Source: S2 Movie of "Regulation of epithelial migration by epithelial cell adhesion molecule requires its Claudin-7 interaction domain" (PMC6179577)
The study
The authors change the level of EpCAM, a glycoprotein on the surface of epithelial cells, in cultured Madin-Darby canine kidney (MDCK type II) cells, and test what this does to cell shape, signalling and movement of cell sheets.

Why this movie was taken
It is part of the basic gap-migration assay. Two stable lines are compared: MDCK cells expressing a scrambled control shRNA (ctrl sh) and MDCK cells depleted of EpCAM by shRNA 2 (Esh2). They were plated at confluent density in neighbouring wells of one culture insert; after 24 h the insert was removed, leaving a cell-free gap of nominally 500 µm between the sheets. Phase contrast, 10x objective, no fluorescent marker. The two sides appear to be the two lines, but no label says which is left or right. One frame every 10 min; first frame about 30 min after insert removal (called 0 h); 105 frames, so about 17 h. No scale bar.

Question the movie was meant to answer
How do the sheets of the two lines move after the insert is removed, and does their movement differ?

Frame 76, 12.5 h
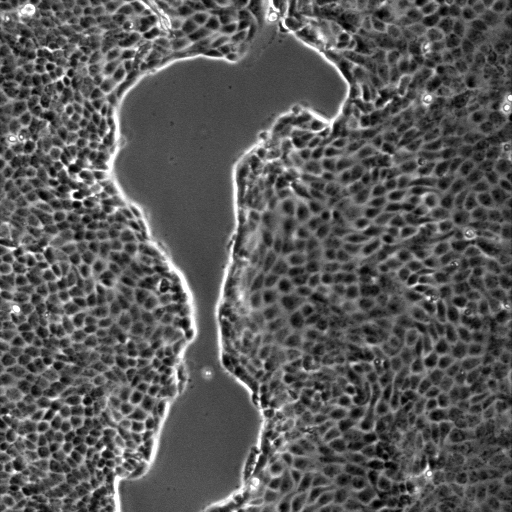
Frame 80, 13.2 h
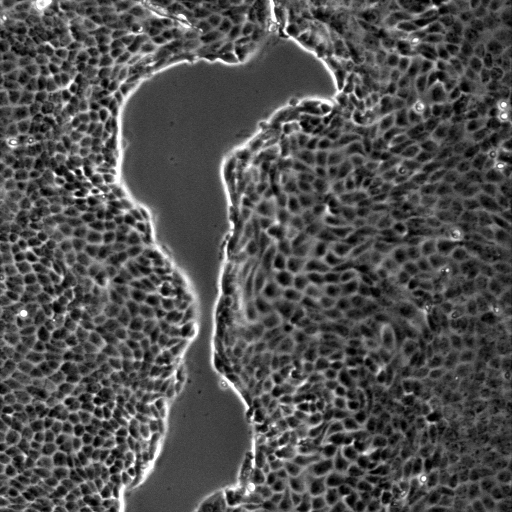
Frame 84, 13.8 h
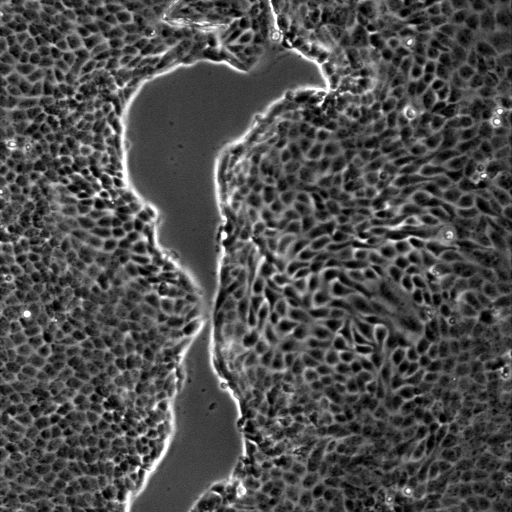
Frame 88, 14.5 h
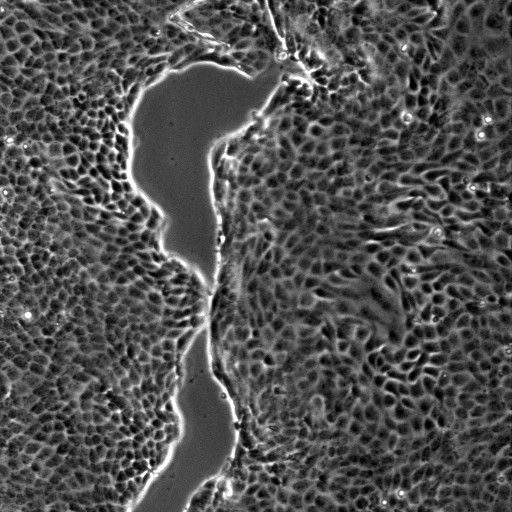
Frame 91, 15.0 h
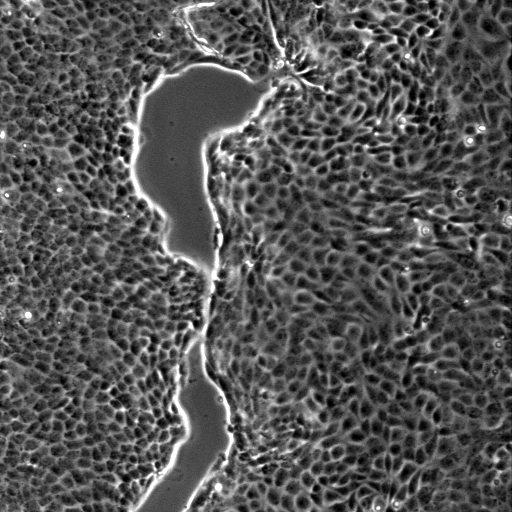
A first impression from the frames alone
The slower sheet seems to do the visible reaching across: the left margin thins into a grey veil before each contact, while the right rim stays sharp. Frames: at the top, a broad left lamella crosses to a right border that keeps its bright rim. At the pointed bulge, the left rim dissolves into a pale haze from about 13.2 to 13.8 h, before contact, while the facing right rim stays thin and bright. The zipper fork at 14.3-15.5 h again shows a grey fringe on the left side only. Established knowledge: loss of the phase halo usually means a thin, flat edge. Inference: the two sheets may use different front modes, protrusive on the left and rim-restrained with followers pushing on the right. The sheet that covered more ground would then be the one with less visible protrusion. Overlapping halos of two close edges could mimic a haze, but would not easily spare one rim each time.

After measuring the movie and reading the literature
Thin cell edge bridges some final gaps
Where two spreading kidney-cell sheets meet, one sheet alone thinned into a flat veil in 5 of 8 contact stretches seen in three movies, but it was the slower sheet in only 4 of those 8, so the veil is not shown to be a fixed trait of the slower sheet.

The tests that would settle cause could not be run: no actin or membrane label, no same-line pairing, and I did not measure rim against curvature or the whole margin in frames 71-98.

Two MDCK sheets face each other, control shRNA left and EpCAM-depleted Esh2 right (Fig 1C). The reader saw the slower left sheet thin to a veil before each contact while the right kept a bright rim, and proposed two front modes.

The veil is real in 3 of 5 contact stretches. At the pointed bulge's upper flank the left rim falls from 3.5 to 2.1 times background over frames 74-82 while the right stays at 3.0-3.4. The top lamella and fork fringe were judged by eye. Halo overlap alone does not explain it: 20 px lower, the left rim is 3.3-3.6 at frames 84-86, to 6 px between rims, and the right dims, although the left dips once to 2.57. Side-biased optics are unlikely, since the veil is on the right in S5.

"Each contact" fails in 2 of 5: that lower flank, and the lower pocket, which closes with a bright left rim and an advancing flat right cell. The top lamella existed by frames 40-44, hours before contact. Up to frame 70 the right margin is the dimmer: 17-20% against 1-5% in frames 1-50, then 16% against 13%. That matches the paper's 11% lamellipodial edge in Esh2 and 6.4% in control at 6 h (Fig 4F).

Across movies, the side gaining more area has the dimmer margin in 4 of 5 measured (S1, S2, S3, S6). S5 is the exception: slower Esh+EY is dimmer along its margin and veiled at contact, 3.15 to 1.53 against 2.9-3.3. In S6 the faster EIY sheet reaches across at one contact and both sheets thin at the other. Overall a one-sided veil appears in 5 of 8 stretches, on the slower sheet in 4 of 8.

I infer, at about 65%, that flat and bright-rimmed fronts are local states of both sheets which contacts sample. Published MDCK work shows both modes within one sheet, set by edge curvature (PMC12527913), though the convex bright right bulge shows curvature is not enough here. Follower pushing and which sheet lies underneath are untested.

What remains is a weak hint (4 of 6 stretches in S2 and S5, not independent) that the EpCAM-bearing sheet more often bridges: 10%. The paper scores edge lamellipodia at 6 h; the passages and figures I read do not cover contact.

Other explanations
1. Line-specific modes (EpCAM-bearing sheet bridges; depleted sheet rim-restrained and pushed): about 17%. For: 3 of 5 S2 stretches; S5 contact, Esh+EY rim 3.15 to 1.53 (f74-81) against Esh 2.9-3.3; S5 whole margin, Esh+EY dimmer in all three periods (dim fraction 21/17, 47/19, 25/20%), which goes against my reading; a slight haze by eye at the MDCK tip in S1 f103-105. Against: the side that gained more area has the dimmer margin in 4 of 5 movies measured (S1, S2, S3, S6; S6 tied in f1-25; S5 is the exception); Fig 4F; S6 second contact. Follower pushing was not tested.
2. Overlapping halos as main cause: about 5%. The veil starts with rims 20-25 px apart and spares one rim; at y=322 the left stays bright to 6 px. It does affect values below about 10 px.
3. Tilt, focus or phase-ring asymmetry: about 3%. Veiled side is left in S2, right in S5.
4. Thinning triggered by the approaching sheet: about 5%. Timing at y=302 and in S5 fits; the early top lamella and y=322 do not.

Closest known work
Nearest opened: PMC12527913 (passages): MDCK edges use lamellipodia where convex and actin bundles where concave, in patterned gaps and natural colonies. Same: both front modes coexist in one sheet. Differs: one cell line, no meeting of two lines. PMC6179577 (source, opened): same lines, lamellipodial edge scored at 6 h, Esh2 more protrusive; not contact. Left as new: only the description of one-sided veils at first contact between these lines. PMC4510701 (not opened, abstract): gap geometry sets crawling versus cable. PMC9276766 (not opened, abstract): sheet collisions, displacement by density-linked pressure; the abstract does not address lamella asymmetry.

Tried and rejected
Rejected: halo overlap as sole cause; optical side bias; repeated frames; 'left protrusive, right restrained' as a mode of the whole movie (margin reversed to f70). Gap tracking below 10 px was unreliable and replaced by peak tracking, where S2 y302 left values after f85 and S5 values after f82 may sit on the wrong feature and were not used. S4 segmentation failed. S5 whole-margin data went against my reading and are reported under rival 1.

